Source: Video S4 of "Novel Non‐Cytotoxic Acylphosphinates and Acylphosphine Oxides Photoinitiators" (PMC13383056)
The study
The authors synthesise acylphosphine oxide and acylphosphinate photoinitiators, molecules that start polymerisation when illuminated, and measure their photochemistry and curing. They also test how cultured cells respond to one new compound, TMO-DOPO, and to the commercial photoinitiator TPO.

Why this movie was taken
It belongs to the live-cell test. Mouse C3H10 T1/2 mesenchymal stem cells are filmed with a label-free holographic microscope (HoloMonitor M4). The text assigns Videos S3 and S4 to TMO-DOPO, used at 50 µM; the frames do not name the compound, and how S3 and S4 differ is not stated. There is no fluorescent marker: colour is computed from the holographic phase image, with a scale from 1.3 µm (magenta) to 19.8 µm (yellow), presumably cell optical thickness or height; background is black. Single panel, scale bar 300 µm. The printed clock runs from 0:00 to 20:00 hrs over 41 frames, so about 30 min apart if evenly spaced (the text says 18 h of monitoring).

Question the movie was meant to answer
How do cell number, movement and shape behave over time in the presence of this compound?

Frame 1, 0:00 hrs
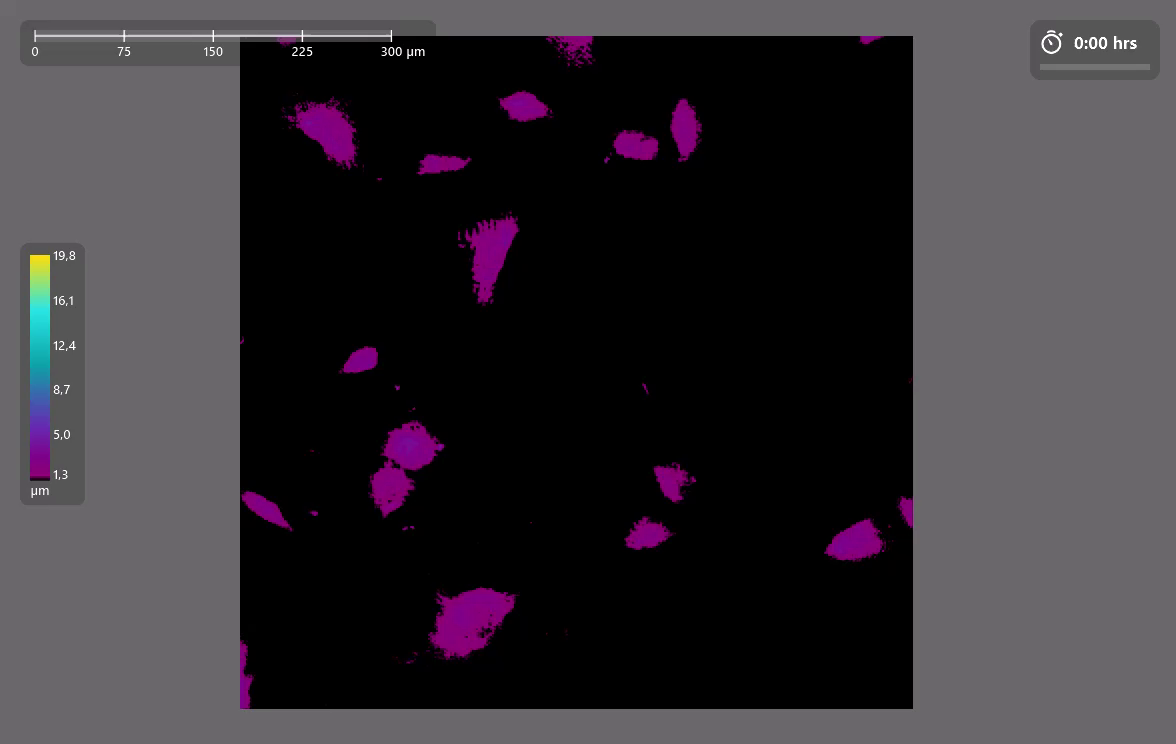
These C3H10 T1/2 cells are mouse mesenchymal stem cells, fibroblast-like cells that live by adhering. Integrin-based adhesions hold them to the dish, actin polymerisation pushes out thin lamellae, and actomyosin contraction pulls the rear along. In culture such cells normally crawl as individuals, and they round up into tall bodies to divide before flattening again. The experiment asks whether they keep doing this with a photoinitiator present, probably TMO-DOPO at 50 µM. A toxic compound could stall migration, block division, or make cells retract, bleb and detach. Rounding alone would be ambiguous, because both mitosis and dying cells increase optical thickness, so what follows matters: two respreading daughters or a shrunken remnant.

At the start the population is sparse, adherent and spread. About 14 whole cells, plus several cut by the field edge, all sit near the low end of the thickness scale, and the thickest part, in some cells, is a central region that is probably the nucleus and surrounding cytoplasm. Shapes range from spindles to broad polygons and a tapered wedge, consistent with motile fibroblastic cells. Their ragged margins suggest lamellae thinning below the 1.3 µm display limit, so true footprints are probably larger. No cell is visibly rounded for mitosis or death. Two cells touch, perhaps sisters, but one frame cannot show that, nor any movement.

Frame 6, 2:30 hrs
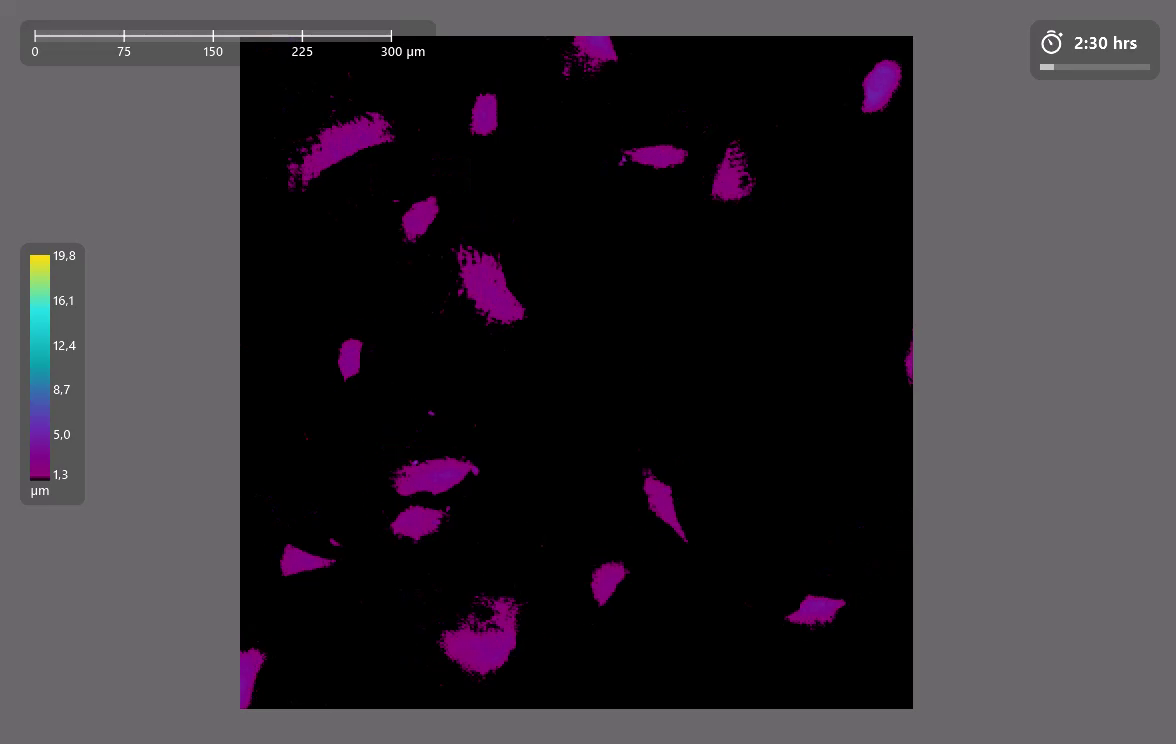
The cells are actively migrating and remodelling, so motility persists in the compound over these first hours. After discounting a common shift of roughly 8 µm in the first half hour, probably stage movement, several still travel about 40-60 µm in differing directions, while others barely progress. The touching pair parts between 0:30 and 1:00, then both elongate as close neighbours; they need not be sisters.

Polarity is being reorganised: one polygonal cell becomes a tapered spindle, and another draws into a broad crescent. Actin-driven protrusion coupled to adhesion turnover and rear contraction probably underlies this. One small cell looks broken up from 0:30 to 2:00, then reappears whole, so it probably thinned below the display limit rather than fragmenting. The gap opening in the largest cell is probably similar thinning.

The rise from 14 to 15 whole cells comes from a thicker, elongated cell entering at the edge. No tracked cell rounds, divides or detaches; so short an interval cannot exclude slowed proliferation.

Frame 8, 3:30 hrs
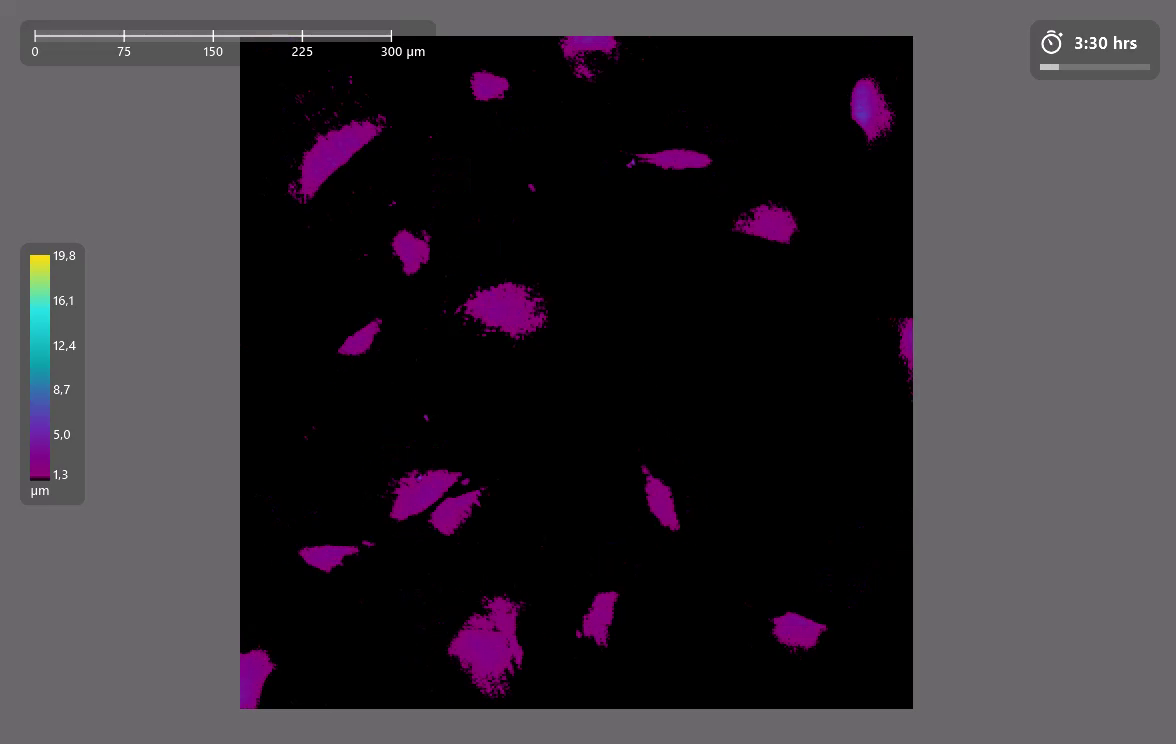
The cells keep crawling as individuals and switching shape quickly, so one more hour with the compound leaves their motility machinery working. The fastest, a wedge-shaped cell, moves about 45 µm, part of it in each half hour, and shortens into a compact but still thin oval. Others cover roughly 20-35 µm in different directions, and the crescent-shaped cell barely advances. One spindle draws in its long tail, while another stretches out a thin one behind its body. This probably reflects rear adhesions releasing in one cell and still holding in the other, as actomyosin pulls.

The two former neighbours come together again: the smaller slides about 30 µm along the larger, and both align in parallel across a narrow gap, perhaps by contact guidance. The largest cell's gap fills in, supporting thinning rather than damage. The thicker cell that entered earlier develops a thin fringe beside its still-thick core, suggesting it is spreading.

All 15 whole cells persist; none rounds up, divides or detaches.

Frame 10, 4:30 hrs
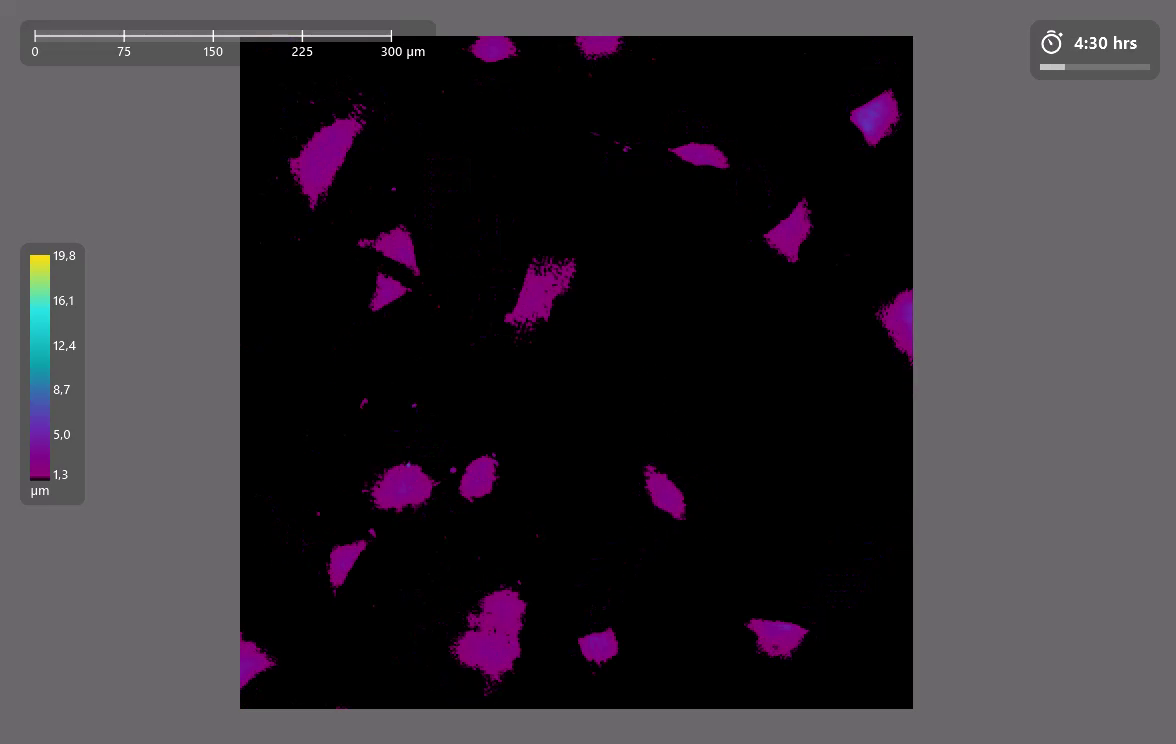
The cells remain polarised, crawling individually and switching direction, so another hour in the compound has not visibly stalled motility. One small cell advances about 40 µm, mostly in the second half hour, and stops just short of a neighbour. Both become triangular with facing edges, perhaps from contact sensing, though approach alone cannot show signalling.

The aligned pair separates: the smaller cell narrows into a spindle, slides past the larger, then shortens into an oval beyond a clear gap. Their alignment was thus transient, with no sign of stable adhesion. Another spindle moves about 20 µm as its long tail fades, leaving specks that could be retraction fibres or unrelated debris.

The largest cell now has two lobes joined at a waist; it could be one irregularly spread cell or two overlapping ones, so its earlier "gap" is less certainly thinning.

Whole cells fall from 15 to 14 only because one crosses the field edge. Compacted cells stay thin, so none looks mitotic or dying, and no division is seen.

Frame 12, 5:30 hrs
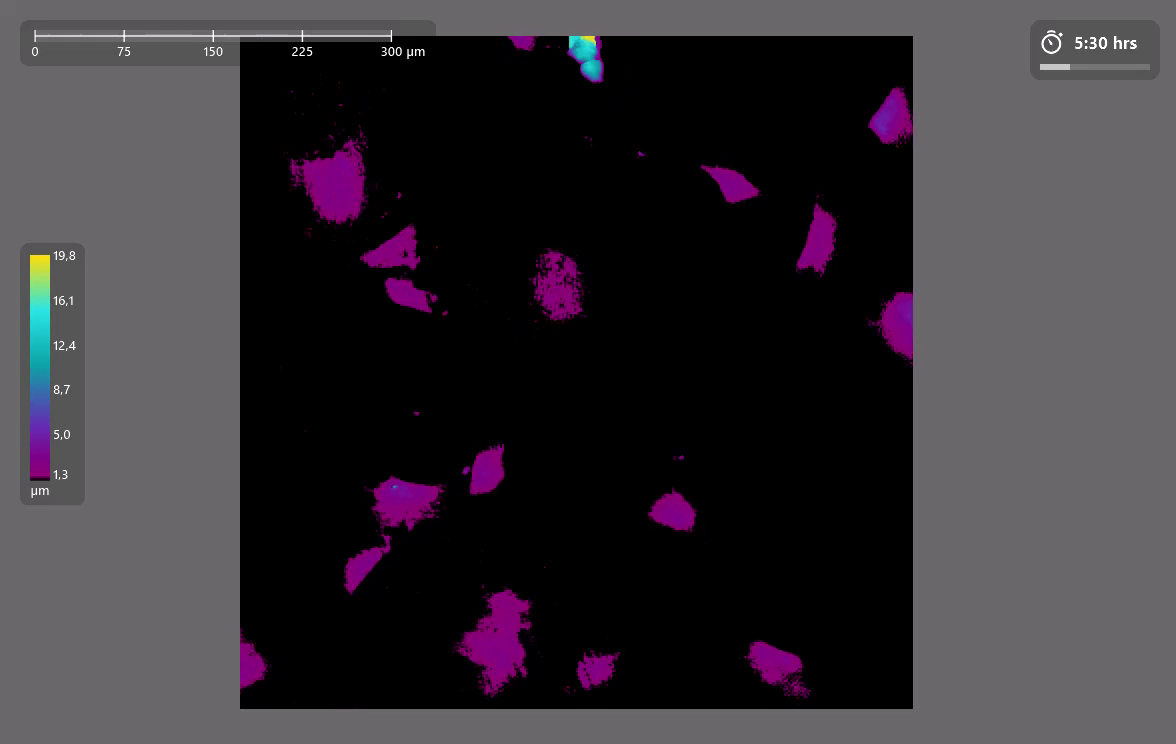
A cell at the field edge has abruptly given up its flattened shape, the first rounding event in the movie. It was thin at 4:30, piled up to roughly 8-10 µm with a thin fringe by 5:00, and is now a tall, lobed body of about 13 µm to near the top of the scale. Mitotic entry would do this: adhesions disassemble, cortical actomyosin tension rises, and the rounded lobes might then be cytokinesis. But apoptotic contraction with large blebs would look similar, the lobes seem unequal, and the edge hides part of the cell. Two respreading daughters would settle it; a persistent or fragmenting remnant would favour death.

The other cells stay thin and keep crawling. One spindle travels about 25 µm and broadens. The two facing triangular cells reshape but stay separated by a narrow gap. The central cell shortens into a speckled oval, probably flattening to near the display limit rather than breaking up.

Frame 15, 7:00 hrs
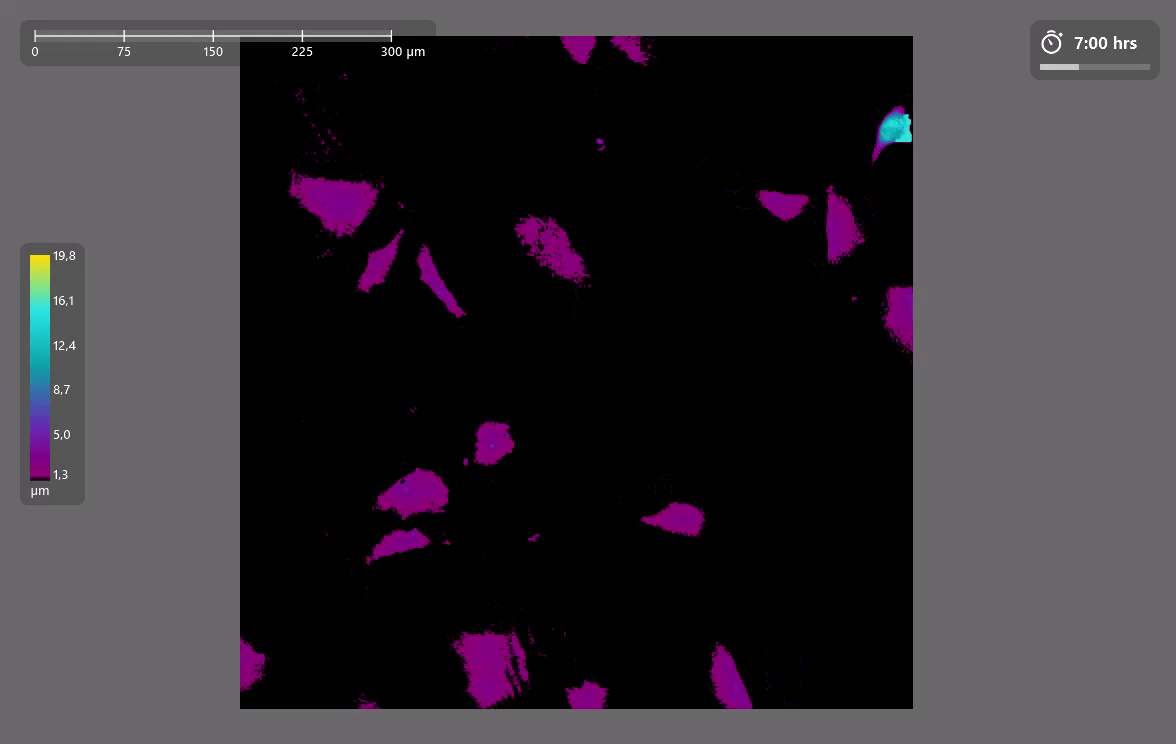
The cell that rounded at the field edge has most likely divided, so the compound did not stop this cell completing mitosis. Its tall body drops to about 5 µm or less by 6:00 as two joined lobes, and by 6:30 it is two flat, separated bodies, as expected when daughters rebuild adhesions and respread. No shrunken remnant is visible, making death less likely, though the edge still cuts both.

A second edge cell rounds between 6:30 and 7:00, rising to about 12-16 µm while keeping a thin, tapered tail, probably still anchored. This could be mitotic entry or death-related contraction; its next steps will decide.

The remaining cells stay thin and motile. The facing triangular cells stretch into spindles and part, so their pairing was transient. The largest cell's upper lobe fades into strands without releasing a second cell, favouring one cell retracting or thinning. Two lower cells reach the field edge, so fewer whole cells does not mean loss.

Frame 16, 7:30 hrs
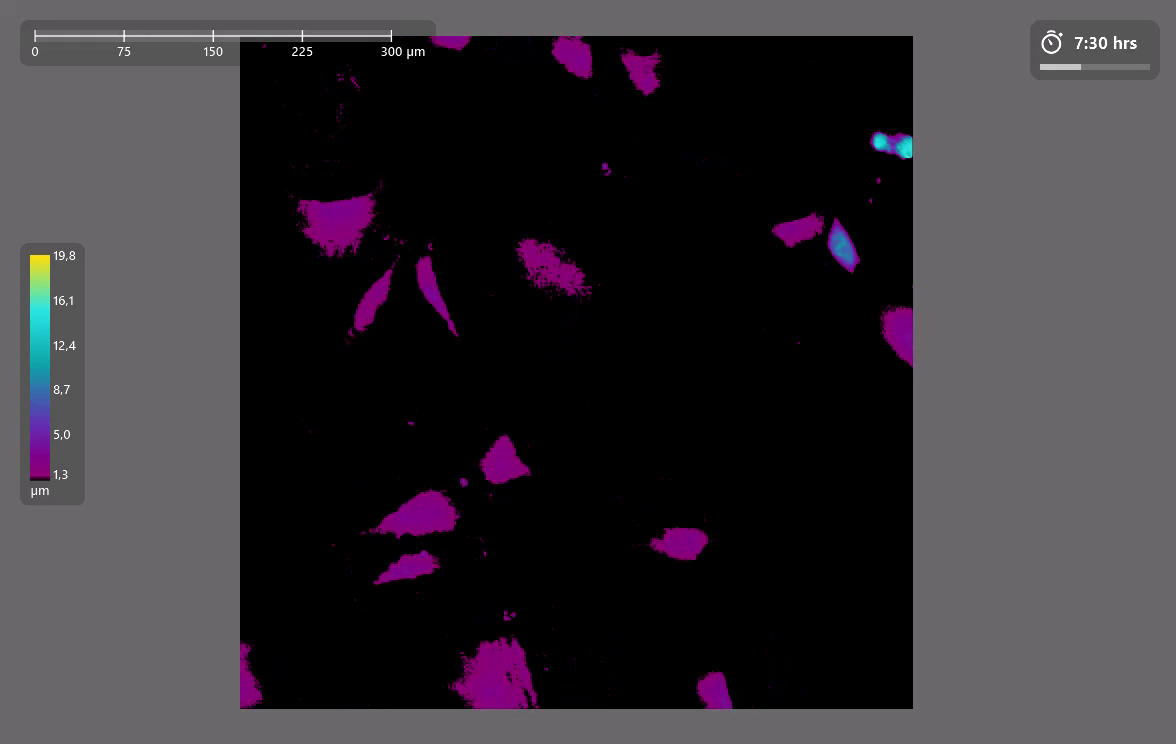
The second rounded cell is most likely in late cytokinesis. Its single tall body has become a dumbbell, two lobes of roughly 12-16 µm joined by a bridge near 5 µm, and its anchoring tail is gone. An actomyosin ring pinching the cell between its separated chromosomes would produce this within half an hour. Mitosis is now favoured over death-related contraction, although the field edge cuts one lobe and respreading is still to come.

Near it, a previously flat cell thickens to about 8-9 µm and draws in to a narrow lozenge. It may be loosening its adhesions to enter mitosis, but simple retraction or early death would look alike at this stage.

Nearly every cell shifts together by about 17-20 µm, probably stage movement, so the cells entering or leaving at the edges do not measure proliferation. Beyond that shift, the rest stay thin and remodel modestly: the rounded cell beside the lower pair becomes triangular, while the two spindles remain separate.

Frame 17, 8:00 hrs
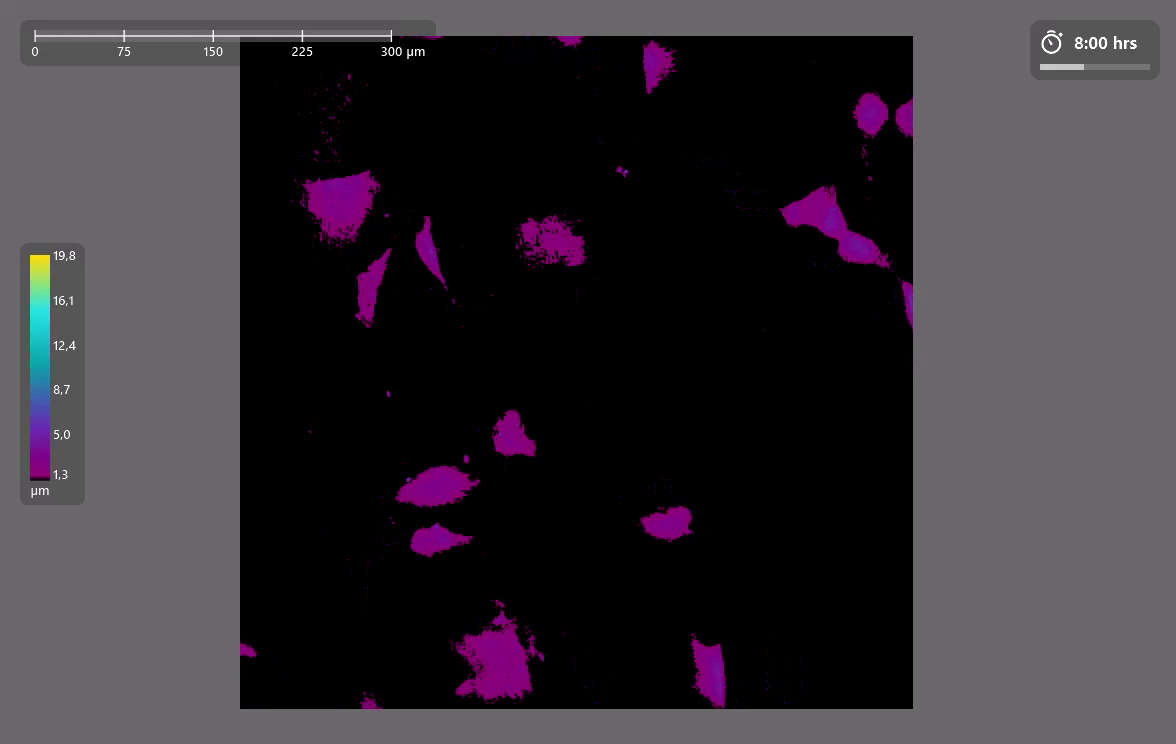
The second edge cell has almost certainly completed division, which strengthens the case that this compound still permits mitosis. The joined lobes, about 12-16 µm tall half an hour ago, are now two separate, rounded bodies no thicker than about 5 µm, one cut by the field edge. Such rapid flattening fits daughters rebuilding integrin adhesions and relaxing cortical tension; no shrunken remnant is seen, though survival needs longer following.

The nearby lozenge has probably divided as well, within this half hour. It is no longer 8-9 µm tall; where it and its flat neighbour lay there are now two masses joined at a narrow waist, each with a core of about 4-5 µm, and one core lies within the neighbour's outline. Two respreading daughters, one overlapping the neighbour, would look like this, and together the masses hold about as much material (thickness summed over area) as lozenge and neighbour did. No dumbbell was caught, so a brief retraction followed by respreading against the neighbour remains possible.

After a common shift of nearly 20 µm that reverses the last one, the remaining cells stay thin and mobile. One spindle advances about 15 µm, and the smaller cell of the lower pair moves about 20 µm while exchanging its blunt and tapered ends, perhaps reversing polarity.

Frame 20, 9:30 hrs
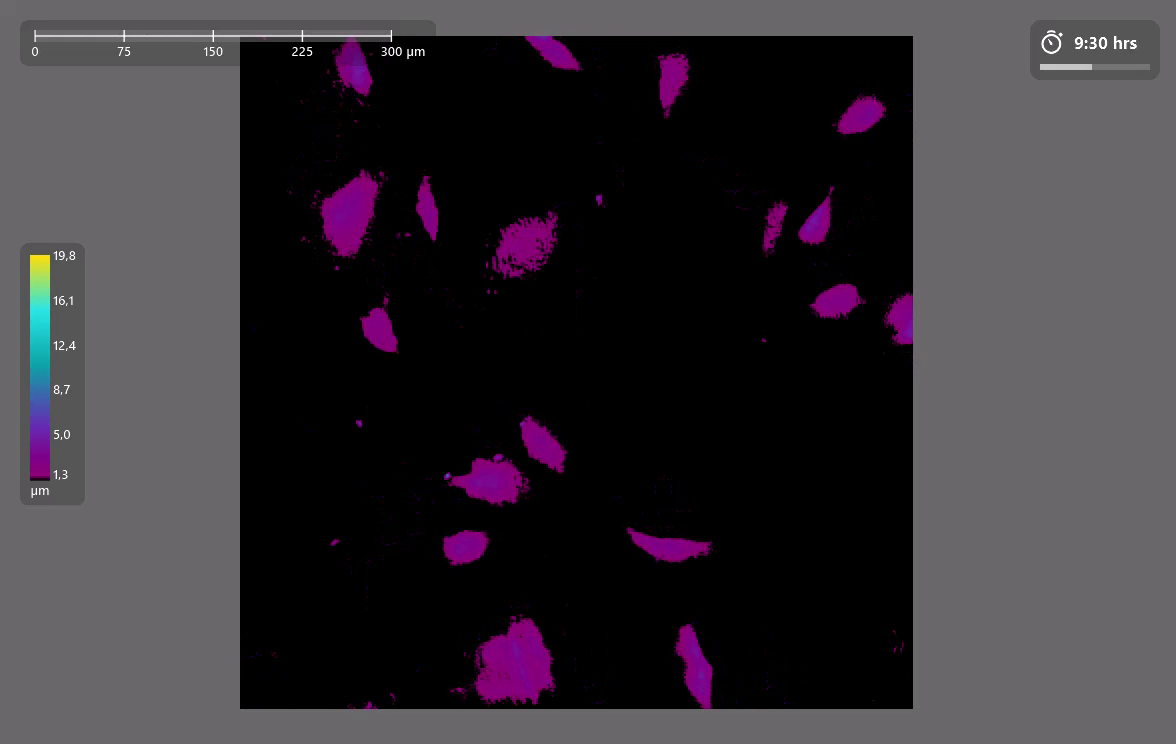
The lozenge's division is now better supported, so proliferation probably continues in the compound: where two joined masses lay at 8:00, three separate bodies now lie. One has moved off by 8:30; the rest is a small thick cell whose tail still touches a very thin one, and that contact is lost by 9:30. The cell that left and the thick teardrop hold nearly equal material (thickness summed over area), as sisters should, while the thin cell holds less than half as much and is probably the original neighbour. The last strand is therefore more likely a tail touching a neighbour than a cytokinetic bridge. Because no dumbbell was caught, an already overlapping third cell remains possible.

Beside them, an edge cell rises to roughly 12 µm or more at 8:30, then flattens over the next hour. That resembles mitosis, but the edge hides the outcome. The earlier division's visible daughter broadens into an oval, supporting its recovery; its sibling leaves the field.

The others stay thin and motile. The two spindles separate further, moving about 30 and 40 µm in opposite directions; one loses its tail after 9:00 and shortens, probably as rear adhesions release under contraction. The larger cell of the lower pair also crawls about 45 µm. Cells arriving at the upper edge are immigrants, not births.

